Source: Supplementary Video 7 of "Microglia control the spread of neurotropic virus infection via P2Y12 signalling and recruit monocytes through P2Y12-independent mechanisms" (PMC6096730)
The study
The authors use pseudorabies virus, a neurotropic herpesvirus, in mice and in primary mouse brain cell cultures to study how microglia, the brain's resident immune cells, respond to virus-infected cells.

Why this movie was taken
It is the infected counterpart of a film of an uninfected culture. Microglia from CX3CR1+/gfp mice were seeded on a sparse culture of mouse astroglia, chosen because sparse cells allow long microglial paths to be tracked. The culture was infected with the pseudorabies strain PRV-Bartha-DupLac (BDL) 2 h before imaging began. Single panel: phase contrast (grey) overlaid with fluorescence (green, GFP of the microglia). No separate colour is described for infected cells. Coloured lines are manually tracked paths of individual microglia, changing from red to blue as time elapses. Images every 10 min for about 28 h; the printed clock runs from 0 h to 27 h. Scale bar 100 µm.

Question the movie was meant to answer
How do microglia move and behave over time in an astroglial culture exposed to the virus?

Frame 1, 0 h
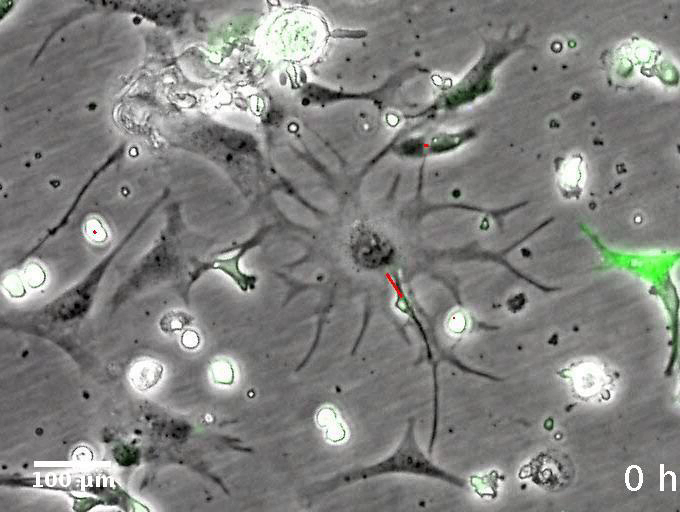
This culture pairs two glial cell types: sparse astroglia, which spread flat and can host the virus, and microglia, which patrol by extending and retracting processes, sense nucleotides and other signals from stressed cells, and engulf debris. GFP made from the CX3CR1 locus marks the microglia, but nothing marks infection, so it must be inferred from how cells behave. Pseudorabies virus is known to enter by membrane fusion, replicate its DNA in the nucleus and need several hours to release progeny. At clock 0 h, 2 h after infection, any infected cell is probably still in an early phase, before much new virus can spread. The experiment asks whether microglia change their speed, direction or contacts as infection advances.

For now the central astroglial cell looks intact, with a distinct nucleus and long branched processes radiating over open substrate. The microglia are diverse: some are compact and phase-bright, probably loosely attached, others are spindle-shaped, and one with strong GFP extends broad arms. A small branched one already touches astroglial processes beside the central cell. Tracks are only dots or a short segment, so no attraction can be judged yet. Rounded cells and a debris-like clump are already present, probably left from plating, so damage here cannot simply be blamed on virus.

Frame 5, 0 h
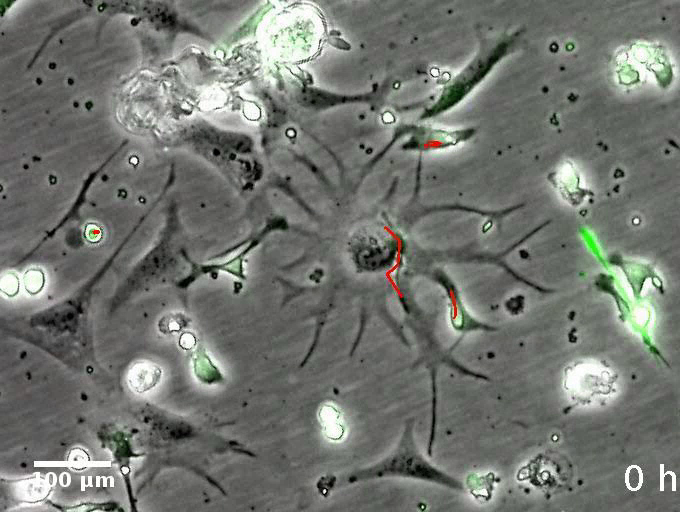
The microglia are actively exploring while the astroglia hardly change, which fits normal surveillance at a stage when infection is probably still early. One microglial cell crawls from a process of the central astroglial cell up alongside its nucleus, adding roughly 75 µm of bending path in about 40 min. The astroglial nucleus and branches keep their form, so this visit is not evidence that the cell is infected.

Two compact microglia, one beside this astroglial cell, flatten and put out processes. This supports the earlier guess that they were loosely attached, and probably reflects new adhesions and actin-driven protrusion. The strongly GFP-positive cell extends a second arm, withdraws it as its body rounds up, then stretches out again with its body shifted away from the centre; a dimmer microglia lies against it. The spindle-shaped microglia only shuttles in place. Motility already differs between cells, without convergence on one target.

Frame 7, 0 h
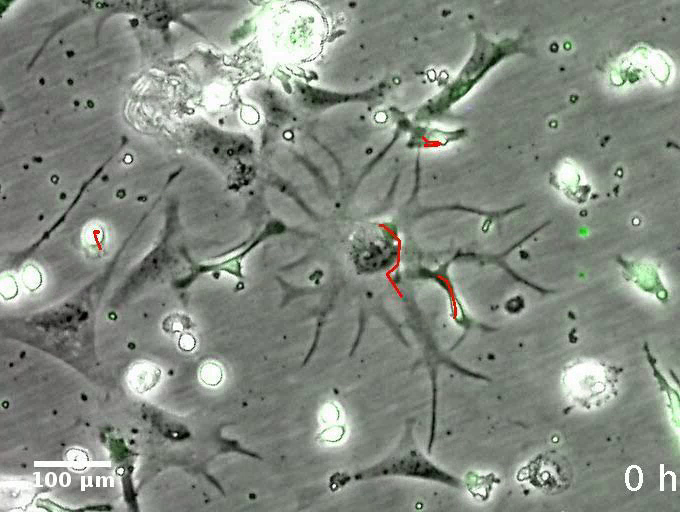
The microglia are still making individual decisions rather than responding together. The strongly GFP-positive cell breaks from its dimmer neighbour and carries its body roughly 100 µm in about 10 min, away from the central astroglial cell and out of view, trailing a long process. That is fast for a microglial cell, and probably needs rapid release of its rear adhesions. A GFP spot remains where the tip of its trailing arm lay, perhaps a shed membrane fragment. The neighbour stays and draws into a compact shape.

Meanwhile the microglia beside the central cell advances about 20 µm and forks where it meets the astroglial branch, probably guided by contact. The one at the nucleus has almost stopped, which may be prolonged inspection.

Adhesion is evidently reversible: one teardrop-shaped microglia rounds up, while a rounded one further out moves and begins to protrude. The central astroglial cell remains intact, so nothing yet ties these choices to infection.

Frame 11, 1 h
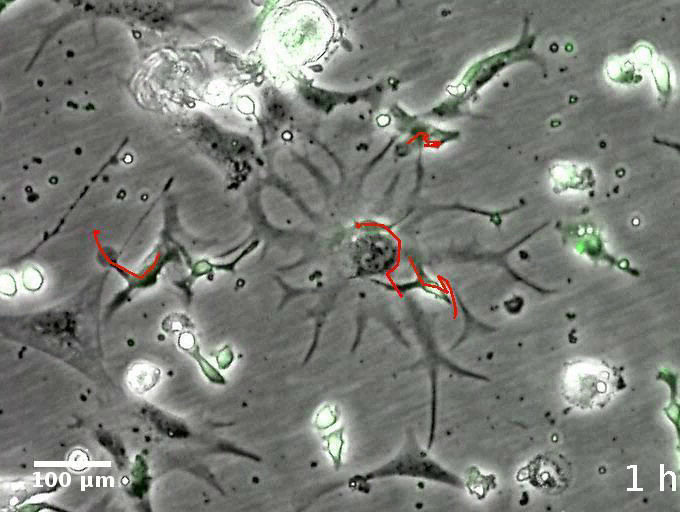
The microglia now combine scavenging, patrol and probably division. One GFP-positive cell crawls over two small GFP spots in turn: the lower vanishes as its leading edge arrives, then the upper ends up as a bright patch within its outline. Phase-bright vacuoles appear and enlarge over the same 20 min, so it is probably engulfing the fragments, perhaps by macropinocytosis as well. This fits the earlier idea that microglia shed them.

A rounded microglia separates into two similar halves within about 10 min, and both then flatten and protrude, which looks like cytokinesis. A neighbouring pair re-spreads similarly. Some rounding I read as loose attachment may therefore have been mitosis.

The compact tracked microglia spreads and travels about 120 µm to an astroglial cell, beside the spindle-shaped one. The microglia at the central nucleus resumes, adding about 30 µm along its rim, while its neighbour doubles back toward that cell. The central astroglial cell stays intact, so this traffic may be ordinary surveillance, not virus-driven attraction.

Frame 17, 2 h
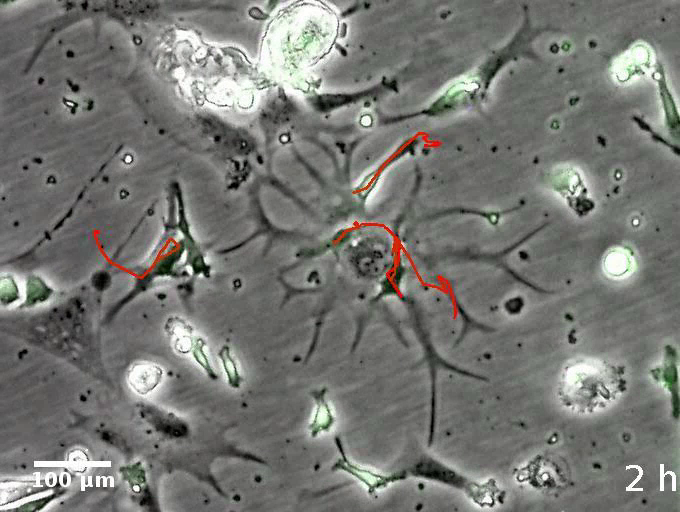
Microglia are now gathering on the central astroglial cell, the first local convergence in this movie. A tracked microglia that had lingered at its outer branches stretches out and moves nearly 100 µm inward, mostly within the first 30 min, then slows near the cell body. The one that had doubled back slips along the nucleus and down its side, while the rim-crawling one spreads past the opposite side. Local nucleotides or chemokines could draw them, but contact guidance along astroglial branches, or chance, also fits. The nucleus and branches still look intact, so infection there remains unproven.

The vacuolated scavenger elongates to touch a GFP-positive, debris-laden cell, keeps contact for about 30 min, then lets go and rounds up within 10 min. Mitosis, detachment or early death could each explain that. Elsewhere, paired rounded microglia flatten, as recently divided daughters would, and one member of another pair crawls to a nearby astroglial cell.

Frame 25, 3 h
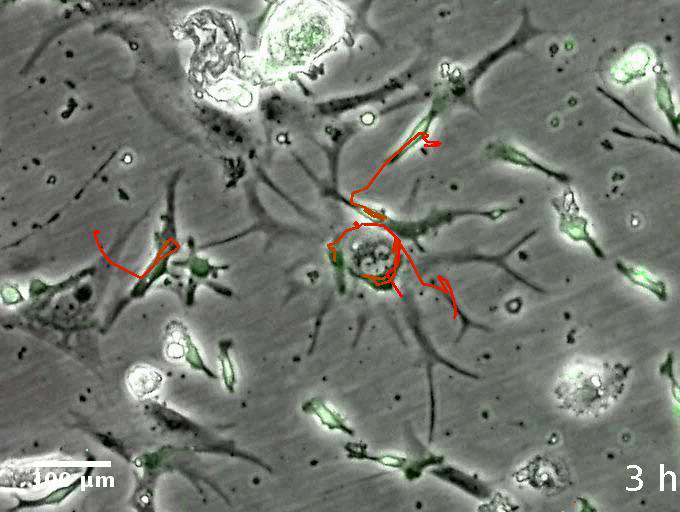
Microglia are renewing their numbers and then going straight back to scavenging. The rounded, vacuolated scavenger splits into two equal cells that elongate within about 20 min, so its rounding was mitosis, not death or simple detachment. A bright GFP patch passes to only one daughter, probably the fragment engulfed earlier. That daughter moves outward, while its sister crawls about 40 µm back to the debris-laden microglia and contacts the clump. The original holder then stretches away without it and the sister retains it, a handover of debris that could reflect shared clearance or incomplete engulfment.

Another GFP-positive microglia, long settled on a bipolar astroglial cell, leaves phase-bright vesicles there and glides toward the central cell. Around that cell, one tracked microglia slips beneath the nucleus, the inward-moving one pauses at its upper edge, and an untracked one extends along a branch. The gathering therefore persists, but the astroglial cell keeps its nucleus and main branches, so infection remains unproven.

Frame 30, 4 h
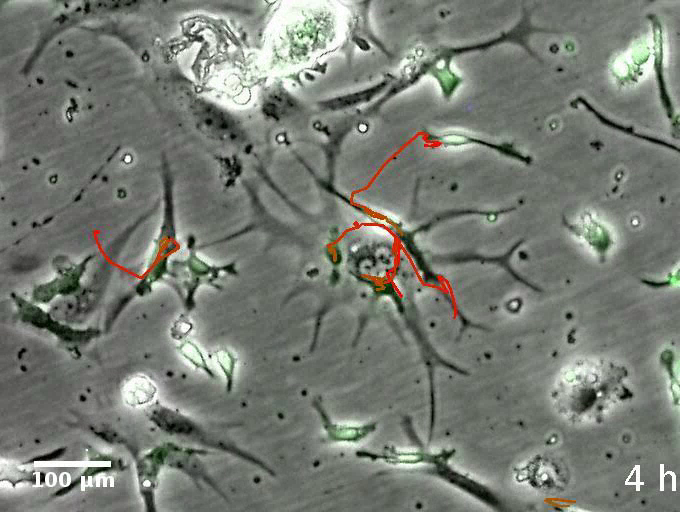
Microglia keep checking astroglial cells, but their commitments are brief. The GFP-positive cell I described as gliding toward the central cell pulls back onto its bipolar astroglial partner within 10 min. It later separates as a compact cell while phase-bright vesicles stay behind, so that exit was a reversed excursion.

The microglia that gave up its debris turns toward this area. Its front advances and its body thins to roughly 140 µm before the rear shortens, fitting protrusion followed by delayed rear release. The daughter that took the clump drags it along, with its body shortening and the clump less distinct, perhaps from progressive engulfment. Her sister reaches the edge of view with the bright patch.

At the central cell, microglia clear the upper branch and an elongated body now lies along its flank. At the far-left astroglial cell, two microglia spread broadly beside the nucleus. Gathering is thus not unique to the central cell, which weakens the case for a single virus-driven target; neither host is visibly breaking down.

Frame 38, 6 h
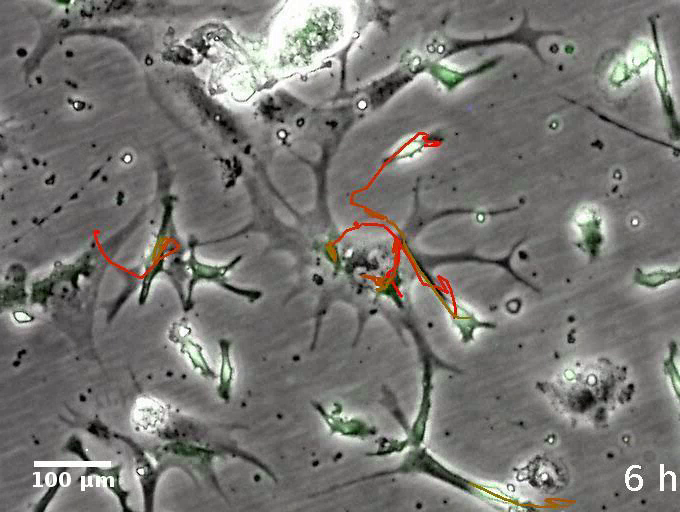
Microglia are redistributing among astroglial hosts, some arriving as others leave, so the central gathering is a turnover rather than a fixed siege. The inward-moving microglia stretches down the central cell's flank, then its rear catches up and it stands compact at the outer end of a branch, over 100 µm further on. Two others still hug the nucleus with little displacement. From below, a tracked microglia travels over 100 µm along another astroglial process, and a dark, weakly GFP-positive body now thickens the central cell's lower branch, probably a microglia climbing it. This repeated use of processes favours contact guidance, without excluding chemoattractants.

At the far-left astroglial cell, one microglia shortens and pulls off, exposing a still-spread host; a phase-bright oval then appears beside it, either this microglia rounding up or another cell. The central nucleus looks less sharply outlined, but overlying microglia could explain that. Its branches persist, so cytopathic infection remains unproven.

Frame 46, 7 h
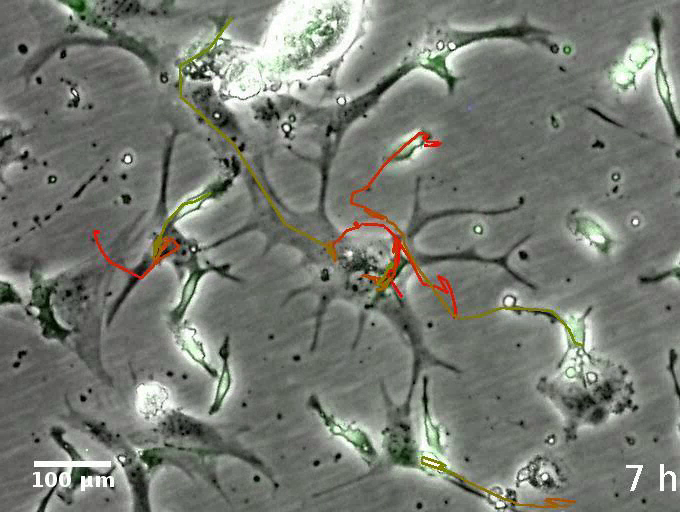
The microglia are dispersing from the central astroglial cell and turning to debris, so the gathering is loosening. The cell at the outer branch tip crosses open substrate, trailing a thin process, then bends sharply and reaches a debris clump about 180 µm along its path, where small vesicles mark the contact. The turn could be a response to a debris-derived cue such as nucleotides, or a chance encounter; phagocytosis is not yet visible.

A second cell leaves the nucleus along an upper astroglial process, slows midway, then passes the large debris mass, covering about 400 µm in all. A third stretches from the astroglial cell lying between the far-left and central ones (the inner-left host) to a smaller clump.

The body on the lower branch was indeed a microglia, but it withdraws toward the lower astroglial cell, exposing an intact branch. The central nucleus remains granular with fewer microglia over it, so my overlay explanation weakens. At about 9 h after infection, early cytopathic change is possible but unproven.

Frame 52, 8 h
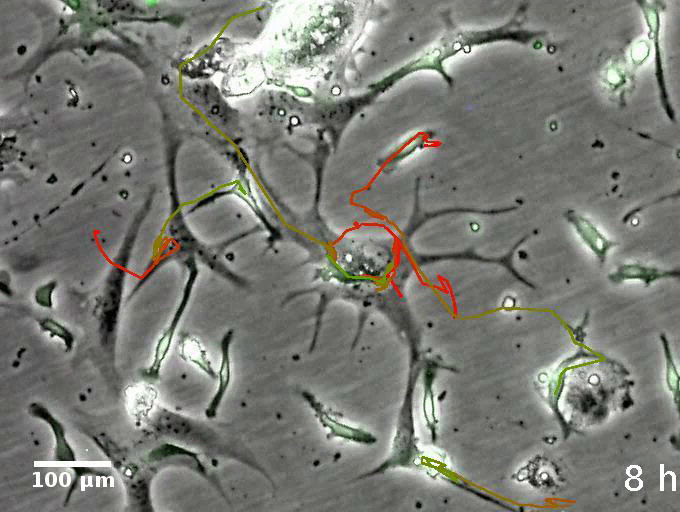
An astroglial cell now changes shape sharply for the first time: the broad, granular cell at the left edge draws in its flat body within about 10 min and stays a narrow, dark spindle. Such a fast collapse probably means actomyosin contraction after adhesions let go. At about 10 h after infection it could be early cytopathic change, but normal retraction fits too, since the cell remains attached. Microglia on its margin are left behind as two separate bodies, perhaps neighbours pulled apart.

Other microglia are probing possible targets. The one at the outlying debris clump, reached after crossing open substrate, crosses its top, reverses, and curves around the opposite side, which suggests attempted engulfment. Another leaves the smaller clump without visible uptake, while a third stretches toward a rounded, phase-bright cell.

At the central cell, a tracked microglia slides about 80 µm along the lower nuclear rim, and the nucleus looks clearer. I was therefore probably wrong to discount overlay there.

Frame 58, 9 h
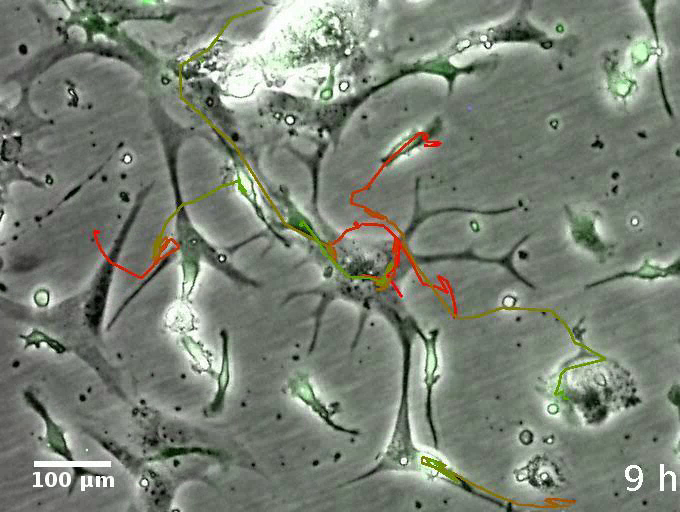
A microglial cell has caught the rounded, phase-bright cell it was stretching toward and now hauls it away. Its upper end first lets go of the inner-left astroglial host and draws down, while its lower end fuses in outline with the target. The pair then reverses, and the microglia re-extends onto the astroglial cell, with the rounded body trailing about 115 µm from where it sat. A strong adhesion towed by actomyosin contraction would do this, probably recognising a dying or loosely attached cell. The cargo remains outside as a discrete body, so this is capture without visible engulfment; nothing shows it is infected. It brushes a second microglia on the way but is not passed on.

The left-edge astroglial spindle again has a broad, flat sheet at its lower end. If that sheet is its own, the collapse I considered possibly cytopathic was reversible, which favours normal retraction.

At the central cell, the tracked microglia leaves the nucleus and advances about 50 µm along the upper process, the route an earlier one used, which supports contact guidance.

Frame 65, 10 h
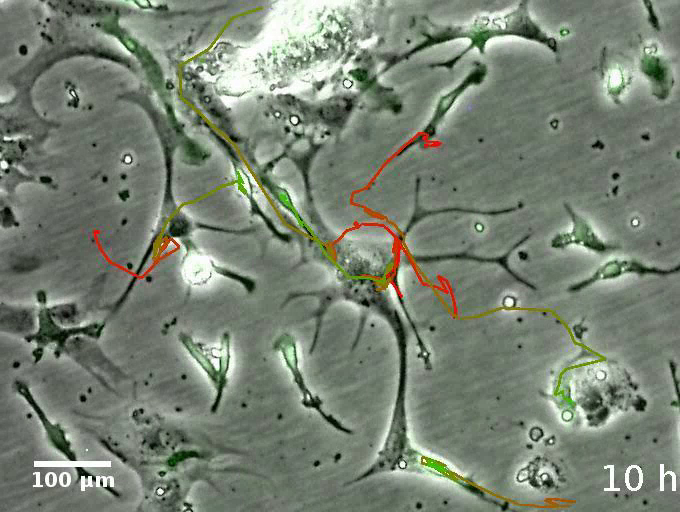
Two astroglial cells now shrink within the same hour, about 12 h after infection, which makes early cytopathic change more plausible without proving it. The left-edge cell shortens and loses its dark spindle, leaving a smaller pale sheet while an adjacent GFP-positive microglia becomes star-shaped. The inner-left host then collapses within about 10 min to a small dark body, but keeps slender processes. Actomyosin contraction after adhesion loss would fit both. The repeat retraction weakens my reading of the left-edge cell as simply recovering.

Before that collapse, the microglia had reeled its captured body up against the host, probably pulling on it, so mechanical strain is an alternative cause. The cargo stays discrete and becomes smoother and rounder, while a GFP-positive process extends away from it; engulfment remains unproven.

Microglial traffic again follows astroglial processes: one cell stretches down toward the inner-left host before it collapses, and another climbs to the central cell's base trailing a thin tail. The central cell remains spread.

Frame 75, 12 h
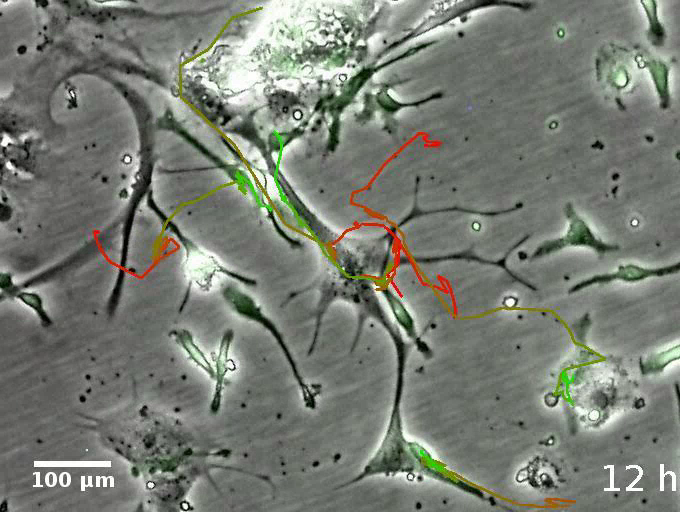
Microglia are converging on material that is probably damaged, with new recruitment at both the captured body and the large debris mass. The captured body loses its smooth outline within about 20 min, turning irregular and vesicular with processes radiating from it. Apoptotic blebbing would fit, but so would re-spreading or microglial wrapping. A nearby GFP-positive microglia first backs off, then reverses and brings its body close to this target, perhaps drawn by released nucleotides.

At the large mass, two microglia from the open substrate reach its margin, while the tracked cell on the central astroglial process makes a rapid run of roughly 80 µm to the fork beside it. At the outlying clump, which a tracked microglia reached around 7 h, that microglia stays as the dark mass becomes paler and flatter, consistent with clearance but also with collapse or spreading.

The inner-left host has redrawn itself into a long spindle, so its earlier collapse now looks more like remodelling than cytopathic death. The central cell's upper processes merge into a thicker trunk while its nucleus persists.

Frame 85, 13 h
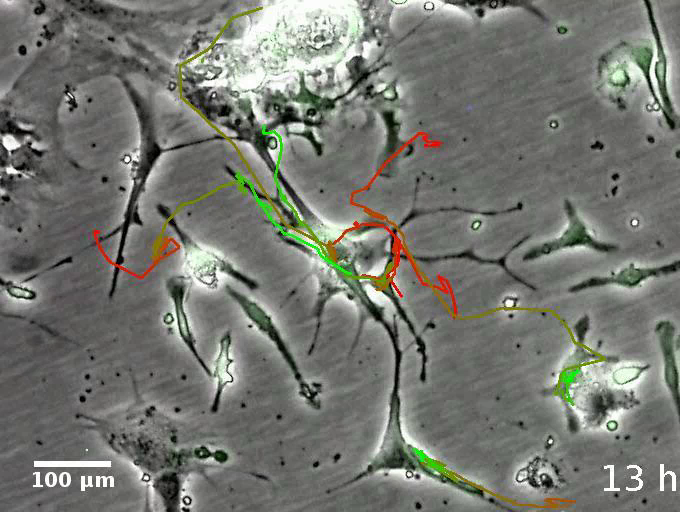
Microglia are returning to the central astroglial cell just as that host shows its first hint of contraction. A tracked microglia that had come over from the inner-left host slides down the flank of the central cell, its front reaching the cell body before its rear shortens. This adds roughly 180 µm of path and again fits contact guidance. The host's body then turns brighter-edged and less flat, with GFP along its upper rim. About 15 h after infection this could be early cytopathic rounding, but an overlying microglia would look similar, and the branches persist.

Recruitment to damaged material also continues. At the outlying clump, an elongated GFP-positive microglia pulls into a compact oval against it, joining the tracked resident, so attachment and rear contraction are clearer than uptake. Near the captured body, a two-armed form resolves into two separate microglia, either former daughters or neighbours; one elongates toward that body.

Further left, a broad astroglial process thins to a beaded strand, consistent with retraction or injury.

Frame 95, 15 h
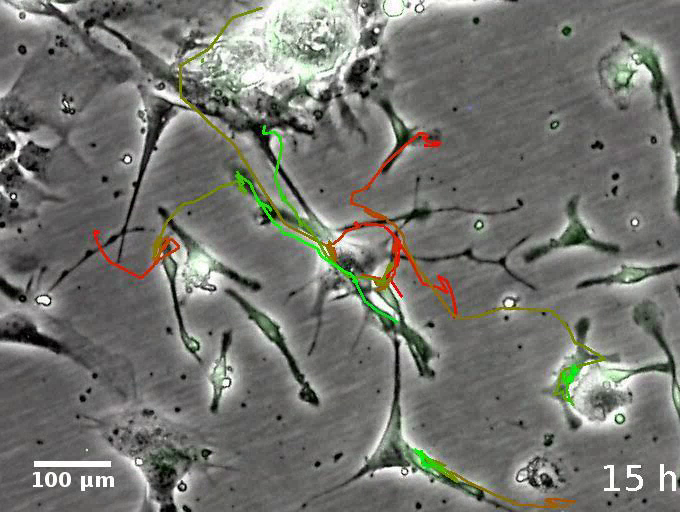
The microglia mostly pass over the central astroglial cell rather than settling on it. The tracked one that had come down its flank continues along the underside and about 60–80 µm onto a lower branch, where a GFP-positive body now thickens the process, again fitting contact guidance. Another GFP-positive front leaves the host's upper rim and runs out along an upper branch, so part of the rim signal was indeed microglial. Even so, the host's body keeps most of its bright edge and does not regain its flat, spread form. Overlay alone therefore no longer explains the change: the cell has probably begun a partial contraction, about 17 h after infection, although its main branches hold.

The inner-left host draws its body roughly 60 µm toward the large debris mass while its lower tip retracts, so it still adheres and pulls like a live cell.

Near the captured body, one microglia turns narrow and phase-bright, then re-flattens and reaches a process to it. At the outlying clump, the oval microglia extends an arm outward to a neighbour while the clump persists, so clearance remains incomplete. Another reaches across open substrate and withdraws within the hour, typical exploratory probing.

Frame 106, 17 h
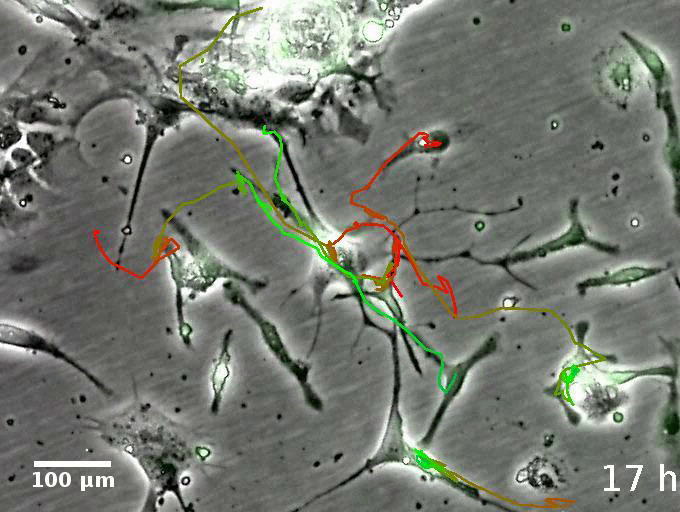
The tracked microglia gives up the central astroglial cell and steers between hosts across open substrate. Its front widens and forks as it leaves the branch; one arm then reaches the lower astroglial cell while the other stays extended. Its body adds roughly 150 µm of path and turns back slightly at the end, as expected when two actin-driven fronts compete. Contact guidance alone cannot explain this crossing.

On the left, astroglial loss becomes clearer. The beaded strand thins, breaks and disappears within about an hour, and a neighbouring flat cell draws in its sheet to become a smooth spindle. At about 19 h after infection, this clustering of retraction fits cytopathic change, but microglial pulling or ordinary retraction remains possible.

The captured body now seems to be taken in. Late in the interval its phase-bright area falls by nearly half within about an hour, while a granular, GFP-positive sheet spreads in its place between the processes that had radiated from it. Engulfment by the microglia that hauled it in is now the likeliest reading, ahead of the apoptotic blebbing or re-spreading I considered, though no frame shows a phagosome closing. The central cell keeps its branches.

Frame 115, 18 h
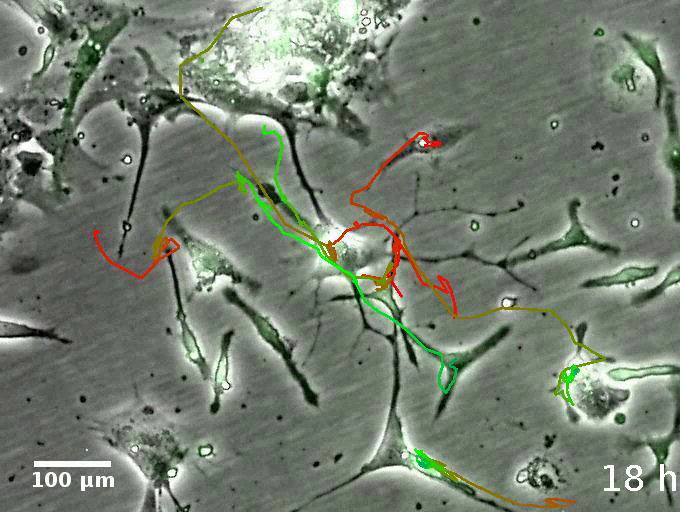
The microglia now let go of several targets while a new one arrives at the damaged left side. Beside the captured body, a microglia that seemed part of the granular sheet pulls out: its GFP-positive body moves outward late in the interval, mostly within 10 min, leaving a thin tail pointing back. It was thus a visitor. The granular, GFP-positive sheet stays where the phase-bright cargo was and is probably the microglia that took it in. The tracked microglia also drops the lower astroglial cell, its arm retracting roughly 50 µm while the opposite arm lengthens slightly, so that crossing ended in a brief probe.

Above the degenerating left group, a large GFP-positive microglia enters and spreads long arms, perhaps sensing damage signals. The nearby astroglial spindle withdraws its tip about 85 µm, and the edge beneath the large mass draws into smooth arcs between anchored processes, suggesting contractile tension. About 20 h after infection, this continuing retraction fits cytopathic change, still unproven.

